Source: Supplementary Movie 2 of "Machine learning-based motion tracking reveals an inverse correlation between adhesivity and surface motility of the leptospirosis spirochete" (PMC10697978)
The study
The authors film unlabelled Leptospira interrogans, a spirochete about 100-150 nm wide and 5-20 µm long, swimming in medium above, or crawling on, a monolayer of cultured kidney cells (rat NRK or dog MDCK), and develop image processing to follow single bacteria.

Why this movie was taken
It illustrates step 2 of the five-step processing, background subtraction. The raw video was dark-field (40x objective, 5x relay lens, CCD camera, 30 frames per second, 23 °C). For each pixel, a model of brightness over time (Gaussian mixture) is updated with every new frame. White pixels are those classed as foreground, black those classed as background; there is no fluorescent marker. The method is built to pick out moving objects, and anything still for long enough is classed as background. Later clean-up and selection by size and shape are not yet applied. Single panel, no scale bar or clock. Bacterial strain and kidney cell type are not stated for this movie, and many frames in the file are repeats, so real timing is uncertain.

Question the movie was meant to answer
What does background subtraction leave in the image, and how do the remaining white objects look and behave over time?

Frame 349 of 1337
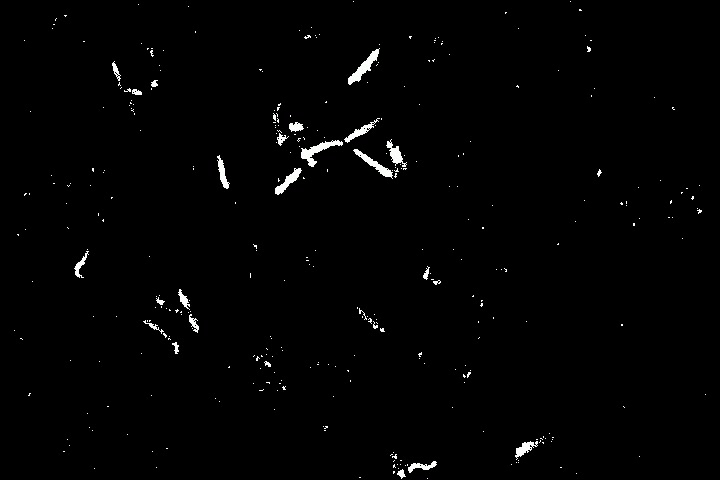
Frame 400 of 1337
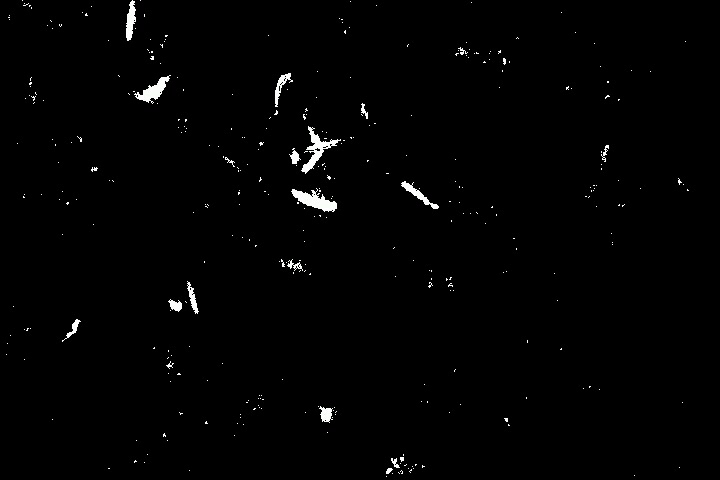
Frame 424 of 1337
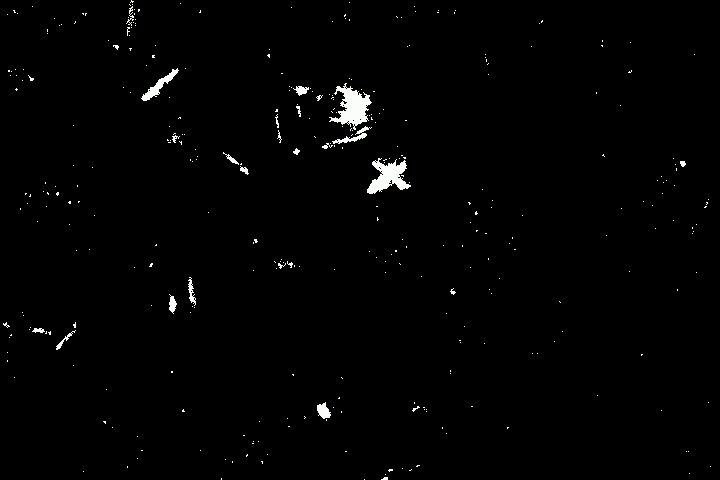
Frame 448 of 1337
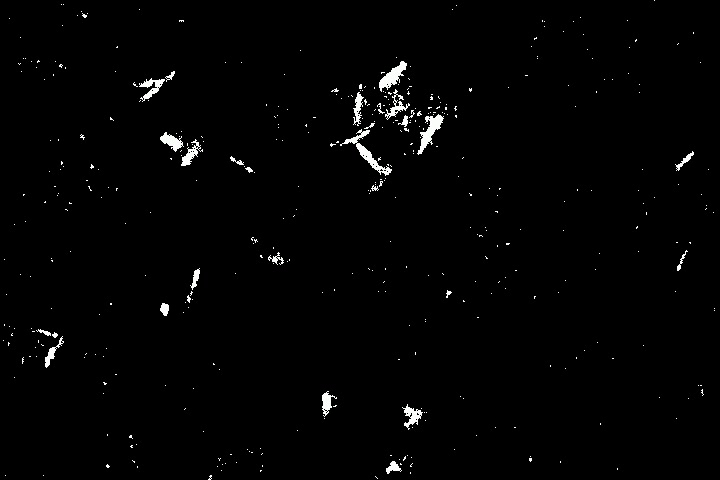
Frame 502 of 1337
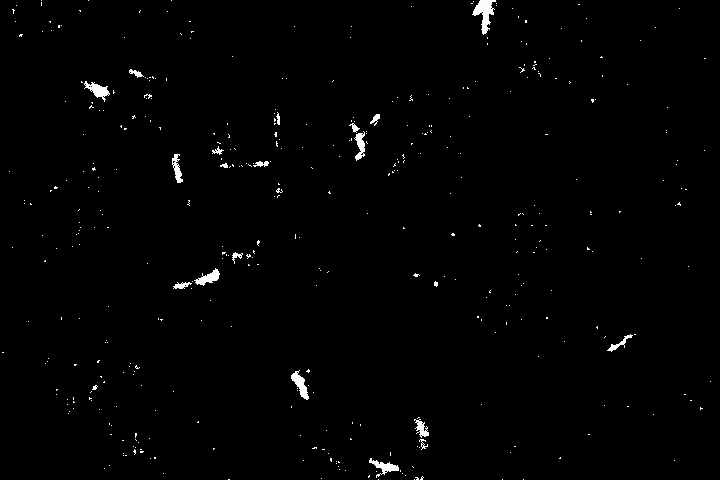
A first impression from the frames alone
The same two end-to-end positions light up in three separate episodes, as if one parking lane is reused. Seen: an end-to-end pair of rods appears on one slanted line at about 323-352. A similar two-part outline appears on nearly the same line at about 733, and again at about 909. Between episodes only part of the line is marked, as thin or railed outlines. For the first episode, earlier comparison with the unprocessed recording showed that one member was the bacterium and the other the darkened place it had left. Inference: the resident may shuttle about one body length back and forth between two resting positions, or successive cells may use the same lane. A surface groove, a kidney-cell border, or adhesion points at either end could guide this. Identity across the gaps is not established. A background model that keeps older brightness states could also make old positions reappear.

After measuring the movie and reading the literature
One bacterium slides end-to-end across a fixed point
The two 'parking places' belong to one corkscrew bacterium sliding back and forth by about its own length, and in seven of its nine rests one of its ends lay at the same fixed spot; a neighbouring bacterium shows a similar but less certain pattern.

The first reader saw the same end-to-end outlines light up in three episodes and asked whether one bacterium shuttles between two parking places. It does. What holds it there was not tested: there is no independent recording, depth, host-membrane signal or adhesin perturbation.

Movie S1 is frame-synchronous with the mask. A brightness kymograph along the lane shows one unbroken body from first frame to last. In 3 of 3 episodes one member of the pair is that body, and the other is the place it has just left, empty in the raw image. The observation is real: one cell plus a background-model ghost. The resting cell then fades from the mask, as the paper's note on stopped bacteria predicts.

The raw track contains nine rests and eight moves. In 4 of 4 right rests the cell's left end lies at lane position 60-61; in 3 of 3 left rests its right end lies at 62-68. So in seven of nine rests opposite ends meet one point. In the other two, both at the same middle position, no end is there. The point is covered in 96% of frames; no other sampled point exceeds 66%. Thirteen resting outlines converge there within 0.9 px and spread on both sides, up to 9 px on the left. Some visits nevertheless repeat one path closely, so partial guidance by the surface remains possible.

A neighbour, cell B, also rests on either side of a point, with outlines forming an hourglass. Its case is weaker: its end positions leave a 6-14 px gap and detected coverage there is only 0.11-0.16. Two other slow cells lack the pattern, so the count is 2 of 4, one of them provisional.

My reading is that cell A is held at one small site and slides through it. That geometry is measured. An adhesin sliding along the outer membrane is inferred; a pinch at a cell edge or junction would look alike.

The paper describes confined crawling statistically and models many transient bonds; its text contains no tether, pivot or reversal, and Figs 2 and 3 do not show one. A referee noticed a confined path in a video. The nearest known case is Borrelia tethered to platelets, crossing end to end and stopping short at each end. Beads moving along Leptospira and frequent reversals on kidney cells are also known; Tahara 2018 could not be opened. What remains new is the single-site shuttle in Leptospira over kidney cells, with strain and host unstated. The next test is whether rests coincide with body tips across many confined cells.

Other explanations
1. Mask artefact only: rejected as the whole cause, since the raw body moves in 3 of 3 episodes; correct for the vacated half of each pair. <2%.
2. Successive cells in one lane: rejected by the unbroken kymograph; other cells cross at steep angles, e.g. 292 and 451-478. ~1%.
3. Groove or kidney-cell border guiding the body: for it, left visits 1-2 and right visits 2-3 repeat their paths; against it, the later left outline and other right outlines depart by 3-9 px while the crossing point stays put. Borders were not mapped. ~12% as the sole cause.
4. Two adhesion points or obstacles at the outer ends: a dark spot lies near the left outer end (296,148), and two middle rests suggest at least one further preferred position; but the outer right end varies between visits while the inner end repeats. ~8%.
5. A pinch point (hole, junction, cell edge, or passage under or through a host cell) instead of an adhesin: same geometry, not excluded. ~30% as the cause of the pivot.
6. Stage drift: excluded; static spots stay fixed on the kymograph.

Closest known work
Nearest: PMC2237901 (opened). Borrelia burgdorferi tethered to a platelet makes repeated complete crossings from one of its ends to the other, stops short at each end and waits; freely movable receptor complexes are proposed, citing Charon 1981 on Leptospira beads. Same: full-length crossings, end stops, rests longer than crossings. Left as new: Leptospira over a kidney-cell layer (one well-measured cell, one weaker), the contact located by convergence, and a repeated middle rest.
PMC8837006 (passages): review; beads move along Leptospira, crawling uses mobile adhesive outer-membrane components. Same possible mechanism; no single-site crossing in the passages read.
PMC7419657 (passages): GFP leptospires on kidney cells, some reversing often with limited migration. Same reversals; no fixed point or end stop in the passages read.
PMC7434897 (passages): back-and-forth movement at a liquid-gel border with one end inserted in agar. Different setting.
PMC5976279 (Tahara 2018) could not be opened, so an earlier description on glass is not ruled out.

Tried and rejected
Reading mask pairs as two bacteria (raw shows one). Successive cells sharing a lane. The three-episode count: the raw track has eight moves, several missed because short shifts light only part of the mask. A strict rule that every rest is an end stop: 2 of 9 rests break it. Coverage as proof for cell B: it came out against (0.11-0.16 at the pivot), perhaps because the raw ridge is weak there and the low-percentile background removes nearly always lit pixels, but this excuse was not tested; B rests on end positions and convergence. Cells C and D: no two-stop pattern. Speeds in micrometres were not claimed: 0.2 um/pixel and 30 fps are stated for the recordings, but the movie is rescaled and has repeated frames. Not run: subtraction with another memory length, kidney-cell border map.

